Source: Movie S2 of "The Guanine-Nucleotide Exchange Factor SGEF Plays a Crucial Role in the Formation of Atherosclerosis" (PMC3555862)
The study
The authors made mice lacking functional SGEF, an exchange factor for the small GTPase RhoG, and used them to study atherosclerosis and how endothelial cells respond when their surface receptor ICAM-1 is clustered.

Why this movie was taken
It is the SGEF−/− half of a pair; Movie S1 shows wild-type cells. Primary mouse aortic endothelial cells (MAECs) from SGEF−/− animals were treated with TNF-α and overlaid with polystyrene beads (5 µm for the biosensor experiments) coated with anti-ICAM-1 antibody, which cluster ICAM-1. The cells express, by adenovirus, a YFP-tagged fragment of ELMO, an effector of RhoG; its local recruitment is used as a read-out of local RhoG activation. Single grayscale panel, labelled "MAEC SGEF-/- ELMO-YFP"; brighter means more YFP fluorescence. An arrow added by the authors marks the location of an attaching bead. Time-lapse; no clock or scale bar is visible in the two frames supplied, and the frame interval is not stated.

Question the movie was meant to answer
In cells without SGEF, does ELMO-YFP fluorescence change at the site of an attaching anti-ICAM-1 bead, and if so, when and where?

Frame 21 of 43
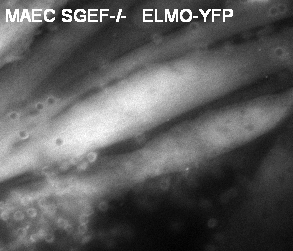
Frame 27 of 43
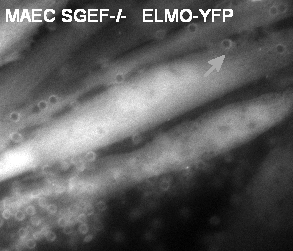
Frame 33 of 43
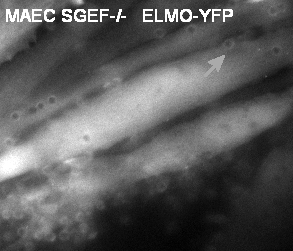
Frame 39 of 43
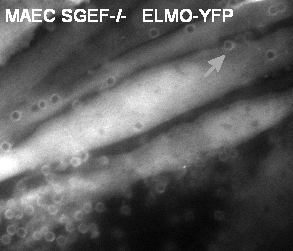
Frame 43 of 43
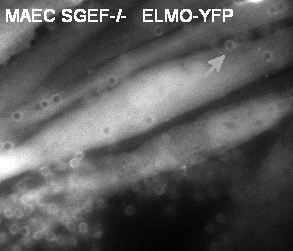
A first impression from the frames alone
Several beads on the brightest cell tend to move toward its middle from both ends. Seen: the dark spot makes large net progress, roughly eight bead widths over the movie, from the lower-left end toward the cell middle, despite a reversal at frames 27-31. From about frame 28 the bead near the upper-right end creeps roughly one bead width the other way, also toward the middle. The near-margin dark bead first seen around frames 34-37 lies farther along and more inward by frame 43. Opposite directions on one cell exclude simple stage drift or one-way flow. Established: cross-linked surface receptors can be carried inward by cortical actin flow. Inference: clustered ICAM-1 may still couple to moving cortex without SGEF, with slips on top. This modifies the earlier preference for plain rolling.

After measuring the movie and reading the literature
Beads wander on one cell; no inward rule
On one mouse artery cell lacking SGEF, three of five antibody-coated beads that were followed moved inward, each in a different way, while one barely moved and one at the cell's border moved outward, so a general pull toward the cell's middle is not shown.

What could not be tested comes first: these movies have no actin marker, inert beads, inhibitors or depth information, so the proposed cortical mechanism is untested. The inward bias could only be counted, and the count does not support it.

Five beads were tracked on or at the edge of one SGEF-null cell. Three moved inward, the three the first reader chose; the authors' arrowed bead was nearly static; one at the left border moved about 27 px outward. Three of four movers is what chance gives (about 0.31). The border bead may belong to the neighbouring cell. The bright cell runs off the frame, so its middle is undefined.

The movements themselves are real. Two puncta keep their separation to about 0.24 px. Against them the dark spot travels 69 px, about seven bead widths. But 60 px comes in frames 19-26, including 27 px across frame 25 where it cannot be detected; it slides back 21 px, recovers and gains only 6 px from frame 27 to the end. The upper-right bead shows no net axial motion until frame 28, then creeps 14.5 px with 15 of 15 steps one way, a run that permuting its steps gives with p=0.011. The margin bead was probably present in the gap from frame 14, and moved onto the cell at frames 34-36 as the margin there advanced about 5 px. The middle of the cell also shifts about 7 px the same way as this bead.

Steps of different beads are uncorrelated, so no common drive is detected. Some results go against my reading: each of the three beads is more directional than sign-flipping predicts, and the dark spot's dimming is mostly explained by where it sits, so it gives little support for loose lifting.

In the wild-type movie one of four beads moves 30 px along its cell while nearby texture shifts at most 3 px. In these two movies, long bead travel is therefore not confined to the SGEF-null cell.

The source paper reports recruitment, protrusions, static attachment and flow retention but no bead tracks. Carriage of surface beads by actin flow is known in fibroblasts (PMC5299216), and clustered ICAM-1 becomes less mobile and binds actin (PMC2893160). What is left as new is one steadily creeping bead. A useful test would track all beads with an actin marker, IgG beads and actin inhibition in both genotypes.

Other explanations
1. Clustered ICAM-1 coupled to inward cortical flow, common to A, B and D (about 12%). For: B's run of 15 steps (p=0.011), A and B in opposite directions, D directional. Against: A reverses 21 px and gains only 6 px in its last 16 intervals; C static; E3 outward; steps uncorrelated; the cell runs off the frame so its middle is undefined.
2. Cortical carriage of bead B alone (about 30% for that bead; compatible with the best explanation). For: slow, smooth, and relative to fixed puncta and a static right-end texture. Against: n=1, started only at frame 28, no cytoskeletal marker, rolling down the cell's slope not excluded.
3. One uniform medium flow or stage tilt: unlikely (below 5%); A and D go one way, B and E3 the other. Local eddies acting on A are not excluded.
4. Stage drift or focus as the source of the displacements: excluded for A, B and D by the puncta.
5. Identity swap of A at frames 24-26 or 28-29, where contrast fell to 2-6% or below detection: about 15%; it would remove A's large net displacement.

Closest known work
Nearest: PMC5299216 (opened): poly-lysine beads on fibroblast lamellipodia are carried toward the nucleus by actin flow, average 46.6 nm/s (2.8 um/min). Same: bead carriage over a cell. Different: lamellipodial edge and inhibitor tests there; here bead B is about ten times slower, on an endothelial cell, with no actin data. 
PMC2893160 (opened): anti-ICAM-1 beads raise the immobile fraction of ICAM-1 and clustering recruits actin and filamin; the passages read measure ICAM-1 by FRAP, not bead travel. 
PMC3555862 (source, opened): docking and flow retention, no bead travel. 
Left as new: only that one ICAM-1 bead on one SGEF-null cell crept steadily for about 15 frames. Searches 19, 20, 27, 28, 32, 33 gave no title or opening reporting inward travel of ICAM-1 beads on endothelium.

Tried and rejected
Global registration and the lower punctum failed as references and were replaced. First automatic tracks of the arrowed bead, E3 and wild-type cluster bead B jumped between objects and were redone with anchors, so those tracks depend on hand-placed anchors. The automatic search for D before frame 34 found the gap rather than the bead; its earlier presence rests on inspection. Dimming as evidence that A lifts when it moves: weakened by controlling for position. Wild-type right-cell texture matching was unreliable (scores 0.5-0.8) and not used.

